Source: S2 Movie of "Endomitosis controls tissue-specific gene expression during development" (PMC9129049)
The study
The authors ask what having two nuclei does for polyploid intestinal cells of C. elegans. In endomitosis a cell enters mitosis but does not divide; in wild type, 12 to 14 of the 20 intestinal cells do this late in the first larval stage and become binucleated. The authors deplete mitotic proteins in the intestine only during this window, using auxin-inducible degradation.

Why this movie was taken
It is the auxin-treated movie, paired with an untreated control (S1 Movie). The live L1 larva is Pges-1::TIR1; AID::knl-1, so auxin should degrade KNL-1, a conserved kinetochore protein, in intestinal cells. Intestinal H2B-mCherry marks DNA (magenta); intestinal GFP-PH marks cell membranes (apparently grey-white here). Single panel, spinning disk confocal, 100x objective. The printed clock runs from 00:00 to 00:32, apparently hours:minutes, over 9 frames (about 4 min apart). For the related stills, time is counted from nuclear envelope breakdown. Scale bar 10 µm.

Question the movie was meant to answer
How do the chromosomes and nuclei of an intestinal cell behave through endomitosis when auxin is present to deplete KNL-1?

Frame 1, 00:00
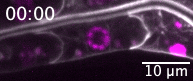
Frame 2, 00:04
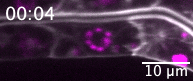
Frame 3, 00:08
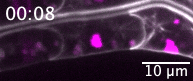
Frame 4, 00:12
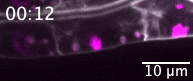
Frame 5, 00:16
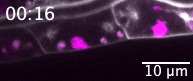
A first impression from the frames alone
A small second H2B body lies off the presumed spindle axis and loosens before the main mass. Frames: a compact H2B body without matching GFP signal stays about 4.5-5 µm apical of the main mass from 00:00 to 00:20. It becomes diffuse by 00:24. By 00:32 it is a dim patch about 3 µm wide, just above the ring-shaped nucleus. Established knowledge: wild-type endomitosis separates chromatin into two equal groups. Here the bodies are unequal and the offset is apical-basal, whereas the visible star lies to the side. Inference: one or a few chromosomes may have been expelled from a weakly attached set and formed a small nucleus or micronucleus that decondensed first. That would be partial missegregation, unlike the single nucleus of the central cell. An out-of-focus nucleus and saturation of the main mass remain alternatives.

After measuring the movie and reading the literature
A stray DNA clump forms its own patch
In the movie cited as showing that gut cells depleted of a chromosome-attachment protein leave no DNA outside the main nucleus, one neighbouring cell (1 of 2 in view that go through mitosis) keeps a small DNA clump several micrometres from its main DNA mass, and that clump later loosens into a faint patch touching the nucleus.

What cannot be tested comes first. The movie shows one plane, has no nuclear envelope or pole marker, starts after the neighbour cell entered mitosis and ends as its nucleus re-forms. There is no second auxin movie. The finding is one of the two cells seen in mitosis.

Without a kinetochore protein, chromosomes should fail to part and re-form one nucleus. The central cell does that. Its brighter neighbour shows a second, small H2B body on the apical side, 4.3-5.4 µm from the main mass in frames 1-7. It lacks the green signal of gut granules: excess near zero in 6 of 7 frames, against +27 to +78 in 10 of 10 granule measurements. In the untreated movie 81 of 84 small magenta bodies are green-positive and the three exceptions are dim.

The body is compact to 00:20, widens at 00:24 while granules next door keep their width, and becomes a dim patch. That it loosens before the main mass is not shown, since about half of the main mass is saturated until 00:28.

No in-plane bridge joins the two in frames 1-5. But the signal in the gap is slightly raised in frames 6-7 and clearly raised in frame 9, so the patch is not visibly separate at the end. This lowered my confidence in a lasting micronucleus.

In frames 5-6 the body and main mass lie near the middle of a line between two GFP foci, on opposite sides of it, and the result survives moving the foci by 5 px. In frames 2-3 the clear left star also lies between them in height. However, the right focus merges with membrane or the image edge. If the foci are poles, this is chromatin on both sides of the spindle rather than polewards segregation. That is inference, and the cause is untested.

The paper states that in all cells KNL-1 depletion gave no micronuclei, citing this movie. Its stills appear to show the central cell, with the neighbour outside the crop. Its count of nuclear chromosome V spots would miss rare loss of other chromosomes.

I give 45% to a small separate nuclear body, 33% to chromatin linked out of plane or rejoining, 14% to another cell's nucleus, 5% to a failed depletion and 3% to an artefact. Among papers I opened, oocytes without KNL-1 missegregate chromosomes; what remains new is a possible exception in intestinal endomitosis, in one cell. The original z-data could decide it.

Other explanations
(a) Chromatin of the same cell linked out of plane (ring or horseshoe around the spindle) or rejoining the nucleus, so no lasting micronucleus: about 33%. For: distance shrinks to 3 µm and the gap is filled at 00:32. Against: no in-plane bridge in frames 1-5, and it loosens while still 4.4 µm away.
(b) Edge of the nucleus of another synchronous intestinal cell above or below: about 14%. For: would give a small spot, then a dim patch; single plane cannot exclude it. Against: as bright as this unusually bright cell, inside its outline, no GFP boundary in the gap, and two cells per dividing ring normally lie on opposite sides of the lumen (established knowledge).
(c) Failed depletion giving two ordinary nuclei, one mostly out of plane: about 5%. For: Fig 1G allows 0-2 binucleated cells per auxin animal. Against: unequal bodies, separation across rather than along the presumed axis; control halves are alike (20,563 and 19,855 in one frame).
(d) Granule, bleed-through or compression artefact: about 3%. Against: green test and persistence over 9 frames.

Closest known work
Nearest opened: PMC9129049, the source: same movie, states no micronuclei. New here: 1 of 2 mitotic auxin cells shows a second H2B body. PMC10329006 (opened at passages): KNL-1 depletion in C. elegans oocytes gives misaligned chromosomes and highly inaccurate segregation, with chromosomes still separating; same protein, but meiosis, not intestine, and no micronucleus claim in the passages read. PMC8714079 (opened at passages): kinetochore-null embryos after KNL-2 loss; no micronucleus passage found. PMC9132275 (Primer, opened at passages): failed karyokinesis after KNL-1 loss, no micronuclei. PMC6303103 (opened; search words absent). Not opened, abstracts in search only: PMC6051344, PMC6505630, PMC10035514: missegregated or misaligned chromosomes and micronuclei in vertebrate cells.

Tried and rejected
Granule (green test with granules as positive control; in the control movie 81 of 84 small magenta bodies have green excess of at least 10, and the 3 exceptions are dim, peak 70-82). Whole-frame defocus at 00:24 (granule widths). Order of loosening: undecidable (saturation). Clear separation at the end: failed, gap filled in frame 9. Automatic pole detection gave mostly membrane hits, so foci were chosen by eye; the right one is doubtful. DNA amount: body is roughly 14-20% of displayed main-mass signal, but saturation and single plane forbid a chromosome count.

